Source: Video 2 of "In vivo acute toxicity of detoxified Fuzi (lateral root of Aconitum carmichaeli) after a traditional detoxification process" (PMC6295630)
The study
Fuzi, the lateral root of Aconitum carmichaeli, is a Chinese medicinal herb containing toxic aconitine alkaloids. It is traditionally boiled for a long time before use. The authors test boiled extracts in mice and zebrafish larvae and measure their alkaloids chemically.

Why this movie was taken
It is part of the zebrafish organ examination. Wild-type AB larvae were treated from 2 days post-fertilisation, for 3 days, with FZ-120 (extract of Fuzi decocted for 120 min) mixed into the water, then observed under a microscope. This larva is from the 865 µg/ml group; Video 1 shows an untreated larva and Video 3 one given 896 µg/ml. Single panel, one larva, transmitted light in colour; no fluorescent marker or stain is described, so colours do not report a probe. No structure is labelled in the frames. No clock or scale bar is shown; frame interval and scale are not given.

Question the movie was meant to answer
How does the heart beat in a larva treated with this dose of FZ-120, and is its rhythm like that of an untreated larva?

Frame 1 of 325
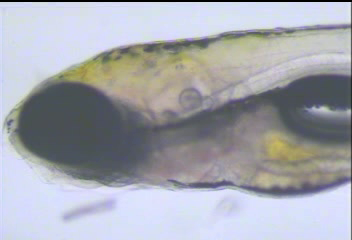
This zebrafish larva, about 5 days old, has a two-chambered heart beneath the throat, between the jaw and the liver. In zebrafish generally, pacemaker cells at the venous inlet fire spontaneously. The impulse crosses the atrium, pauses at the atrioventricular canal and then excites the ventricle, so the chambers contract in turn and push blood through the bulbus arteriosus to the gills. The drug question targets this sequence: aconitine holds voltage-gated sodium channels open, which can overload heart cells with sodium and calcium and trigger extra or uncoordinated beats. Long boiling hydrolyses aconitine-type diesters to less toxic forms, so the movie asks whether the rhythm survives what remains after 120 minutes.

After three days of exposure, this larva looks well developed. Its swim bladder is inflated, an otolith-bearing ear lies behind the eye, and little yolk appears to remain above the pigmented belly wall. The ventral contour runs nearly flat under the heart, without the balloon-like bulge of severe pericardial oedema. The faintly blood-tinted tissue behind the eye probably includes the heart, but the chamber walls are indistinct. A single frame cannot show whether it is beating, and without a frame interval, later frames can reveal relative rhythm but not an absolute rate.

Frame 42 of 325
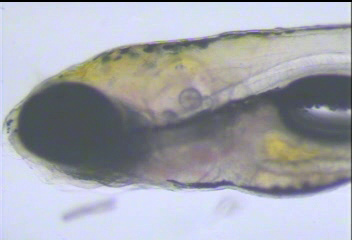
The heart is beating steadily. Over this interval blood fills the same two places in turn: a dorsal, rear site and a ventral site just ahead of it against the body wall. Each swap takes far less time than any drift of the larva, and the ear, swim bladder and trunk stay put, so swimming does not explain it. Haemoglobin in the red cells supplies the contrast, so a chamber reddens as it fills and pales as it empties. The dorsal site is probably the atrium, because it fills gradually and then empties abruptly just as the ventral site, probably the ventricle, fills. The chamber walls themselves are too blurred to outline.

The ventricle fills six times, one cycle lasting about seven frames with little variation. That is what a regular pacemaker with one ventricular filling per atrial emptying would produce, and it argues against arrest or gross uncoupling in this stretch. At this moment the atrium is refilling after the latest ventricular filling. The early sodium-channel effects expected of aconitine, extra or mistimed beats, are not seen so far.

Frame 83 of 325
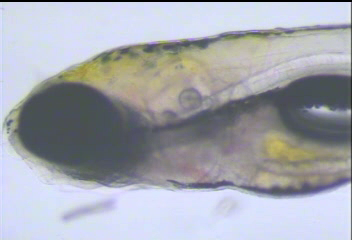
The heart keeps pumping through both chambers, with each atrial emptying followed by one ventricular filling. The dorsal, rear site, probably the atrium, has now paled, and the ventral site against the body wall, probably the ventricle, is full. In zebrafish larvae of this age the ventricle generally sits ventral to the atrium, which fits. As the ventricle pales in each cycle, tissue ahead of it toward the throat briefly takes on the blood tint, probably blood ejected into the outflow tract. This order from rear to front supports naming the chambers this way. A dusky tint farther back, toward the liver, may be blood in the venous inflow.

The ventricle fills six more times, so neither chamber stands still and no beat is dropped. Two consecutive cycles early in the interval are drawn out, by roughly a tenth to a sixth, before the usual cycle of about seven frames returns. A small change like this could be ordinary pacemaker or autonomic variation; on its own it does not show an alkaloid effect.

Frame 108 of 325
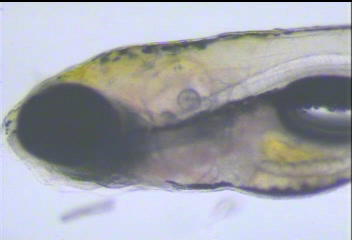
The pacemaker holds back once here, and the heart takes one noticeably long beat. Blood passes from atrium to ventricle three times. The first and last of these fillings follow the one before them by the usual cycle of about seven frames, but between the first and second the atrium stays filled for longer and the cycle stretches by about a fifth. The ventricle then fills strongly, as expected when a relaxed chamber has more time to load. No extra, early filling precedes the delay, so it does not look like the compensatory pause after a premature beat.

Each atrial emptying still leads to one ventricular filling, which argues against atrioventricular block. In the current frame a faint tint spans both sites because the ventricle, full a moment earlier, is emptying while the atrium refills; this is a normal part of the cycle and not a missed beat. One long beat is mild irregularity. It could come from a drug effect on the pacemaker or from vagal slowing, and the frames do not tell these apart.

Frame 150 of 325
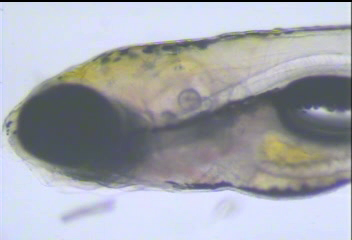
The heart has returned to an even beat, with six ventricular fillings at nearly constant spacing of about seven frames and one atrial emptying before each. The long beat seen earlier is not repeated, so whatever delayed the pacemaker was brief. The atrium fills gradually and hands over its blood within a frame or two, while the ventricle empties more slowly over the next few frames. Conduction from atrium to ventricle therefore seems to keep step from beat to beat.

Both sites are moderately tinted now because the ventricle is partway through emptying and the atrium has begun to refill. Blood entering the atrium in this phase comes from the veins; the ventricle's blood leaves toward the gills, so the shared tint is not transfer across the atrioventricular canal. The jaw and floor of the mouth keep their shape and position through the interval, so no breathing movement is seen.

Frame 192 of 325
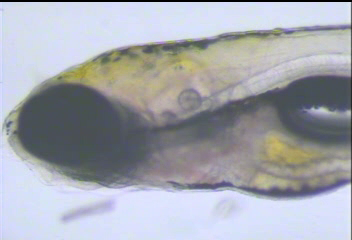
The heart keeps an even rhythm: the ventricle fills six times at about seven frames per cycle, each time just after the atrium empties. Pumping is not fading across the interval as a whole. The latest filling is among the weaker ones, with a paler ventricle at its peak and an atrium that keeps a little of its blood, so this beat probably transferred less. The faint tint over both sites now is the ventricle emptying from that beat while the atrium starts to refill.

The tissue between the heart and the yellow abdominal patch moves very slightly in step with the beat, probably because the contracting heart tugs on its neighbours. The patch itself hardly shifts. A single weak filling can occur when loading varies and is not by itself an arrhythmia, but it means the heart enters the next cycle slightly changed.

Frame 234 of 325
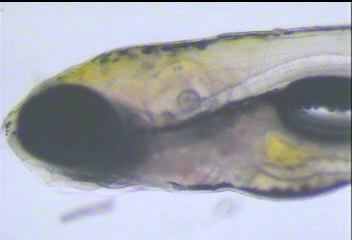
The heart drops a beat. After the weak filling at the end of the last interval, the atrium refills and then stays full instead of emptying on time. The ventricle, having paled, reddens only slowly, and the tint ahead of it in the outflow region fades without a new pulse, so no ejection is seen. Only when nearly two normal cycles have passed does the atrium empty abruptly and the ventricle fill strongly. The gap between beats is about 1.8 times the usual cycle. The next two cycles are also long, by about 20 and 14 percent, before the normal pace returns.

Because the atrium itself fails to discharge, the fault probably lies at or above it: pacemaker cells at the venous inlet fired late, or their impulse did not reach the atrium. In simple atrioventricular block the atrium would have kept emptying on schedule. A feeble atrial contraction hidden in the slow ventricular filling cannot be excluded, and passive inflow through relaxed chambers explains that filling equally well. No early beat comes before the pause, so this is not an obvious compensatory pause after an extra beat. Aconitine can make zebrafish hearts beat irregularly (PMC7327619), so a residual alkaloid effect is plausible, but vagal slowing would look similar.

The ventricle now holds blood again and beats are evenly spaced.

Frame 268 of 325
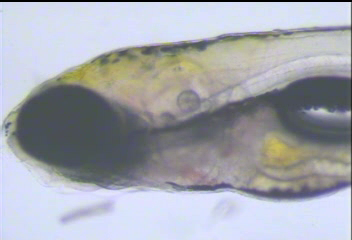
The heart has recovered a steady rhythm. Five ventricular fillings follow one another at almost identical spacing of about seven frames, each just after an atrial emptying, and the ventricle is full now. The dropped beat therefore left no lasting slowing, block or alternation between strong and weak beats. Recovery this quick suits a brief failure of the impulse at the venous end of the heart better than lasting damage to the muscle or to atrioventricular conduction, although the frames do not record electrical activity.

Behind the heart the gut changes shape much more slowly. The rear taper of the yellow abdominal patch shortens and the pale fold beneath it arches, over many heartbeats. This is probably a gut contraction, or contents moving past, and it is too slow to be heartbeat traction.

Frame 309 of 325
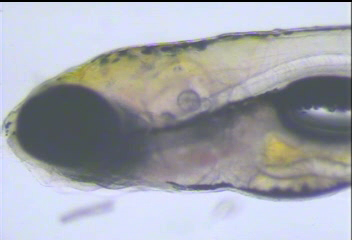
The heart takes one more slightly long beat and then runs evenly. From the full ventricle at the start, the ventricle empties and the atrium refills, then holds its blood a little longer than usual, so this cycle is about 15 percent longer than normal. The following filling is strong. Four more fillings come at about seven frames each, making five in all, and every one follows an atrial emptying. Now the atrium is full and the ventricle pale, the state just before the next handover.

The long beat resembles the earlier mild delays and is far shorter than the dropped beat. Its form is the same, a prolonged atrial filling with no early beat before it, which again suggests a late impulse at the venous end of the heart. The dusky spot behind the heart is darkest when the ventricle is full and lightens as the atrium reddens, a very small change that may be venous blood awaiting atrial relaxation or a moving atrial wall.

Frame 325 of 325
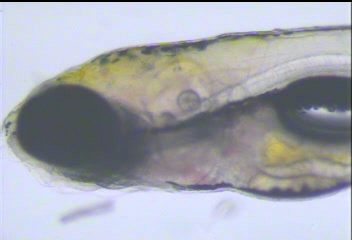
The heart ends the recording beating steadily through both chambers. The ventricle fills three times in quick succession, with the atrium refilling between, and it is full again in the last frame. Two cycles span about 14 frames, so the usual pace of about seven frames per cycle holds to the end.

Taken together with what came before, this larva has a mostly regular beat broken by one dropped beat and a few mildly prolonged ones. Each observed atrial emptying led to a ventricular filling, so coupling between the chambers appears intact and the disturbance lies mainly in when the beat starts. The untreated larva (Video 1) keeps an even rhythm throughout, with no cycle more than about 8 percent above its usual length, so the dropped beat stands out clearly from that control. What interrupted the pacemaker, a residual alkaloid, another constituent or a vagal reflex, is not shown by the frames.

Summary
The larval heart beats through two chambers in turn. Red cells supply the contrast: a dorsal, rear site, probably the atrium, fills gradually and empties abruptly as a ventral site, probably the ventricle, fills. The ventricle then pales while tissue ahead of it briefly takes on the blood tint, probably ejection into the outflow tract. The ventricle fills 45 times in the movie. Most cycles last about seven frames, and atrial emptying and ventricular filling stay paired.

The main event is a dropped beat at about frames 190–204. After a weak filling, the atrium refills and stays full while the ventricle reddens slowly without ejecting; the next beat comes after about 1.8 normal cycles. Two longer cycles follow and then the usual pace returns. Milder delays occur around frames 45–61, 89–97 and 267–276. Frames with shared tint, such as 108 and 150, catch the ventricle emptying while the atrium refills.

In zebrafish, pacemaker activity arises in a ring of cells at the junction of sinus venosus and atrium (PMC8487553). Because the atrium itself failed to empty on time, the pause probably reflects a late or blocked impulse at that end. Simple atrioventricular block is less likely. The movie records no electrical activity, so this remains an inference.

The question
The heart of this larva beats mostly regularly, but its rhythm is not like that of the untreated larva. In Video 1, 52 ventricular fillings follow one another with no pause, and no cycle is more than about 8 percent above the median. Here one cycle is about 80 percent above it, and several others exceed it by 10 to 20 percent. The larva given 896 µg/ml (Video 3) shows the same kind of event, a single gap of about two cycles with a persistently full atrium. The authors' captions report arrhythmia at 6 s in this video and 5 s in Video 3, which fits the two pauses if playback is about 30 frames per second.

The usual cycle is also about a fifth longer here than in Video 1 (5.9 against 4.8 distinct frames; one frame in six repeats the one before). If both were recorded at the same speed, this heart beats about 18 percent slower. The larva in Video 3 is not slower, so one animal per group cannot establish a dose effect on rate. Absolute rate is unresolved: at that playback speed the beat would be about 250 per minute, above the 188 reported for untreated 5-day larvae (PMC11413934).

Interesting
First, the pause involves both chambers, and the atrium stays full. Aconitine is best known for triggering extra beats, yet no early beat precedes the gap. A sinus pause, an impulse blocked before the atrium, a very feeble atrial contraction and a vagal reflex all remain possible. Confidence is high for the dropped beat, moderate for its origin at the venous end. Calcium imaging of pacemaker and atrium, with atropine as a test of vagal input, would separate them.

Second, the larva has an inflated swim bladder and no obvious severe pericardial oedema, and its beat recovers within a few cycles. Rhythm can therefore be disturbed without gross heart failure or malformation. I am fairly confident of this for this animal; scoring pauses over longer recordings in many larvae would show whether they rise with dose, since a short clip could miss a rare pause in a control.

Third, the gut reshapes slowly from about frame 200: the rear of the yellow patch shortens while its front stays in place, probably a gut contraction or movement of contents. Only the tissue between heart and patch moves with the heartbeat, and very weakly. A dusky spot behind the heart is slightly darker when the ventricle is full; it may be waiting venous blood or a moving atrial wall, with low confidence. Labelled red cells imaged at high speed would decide.

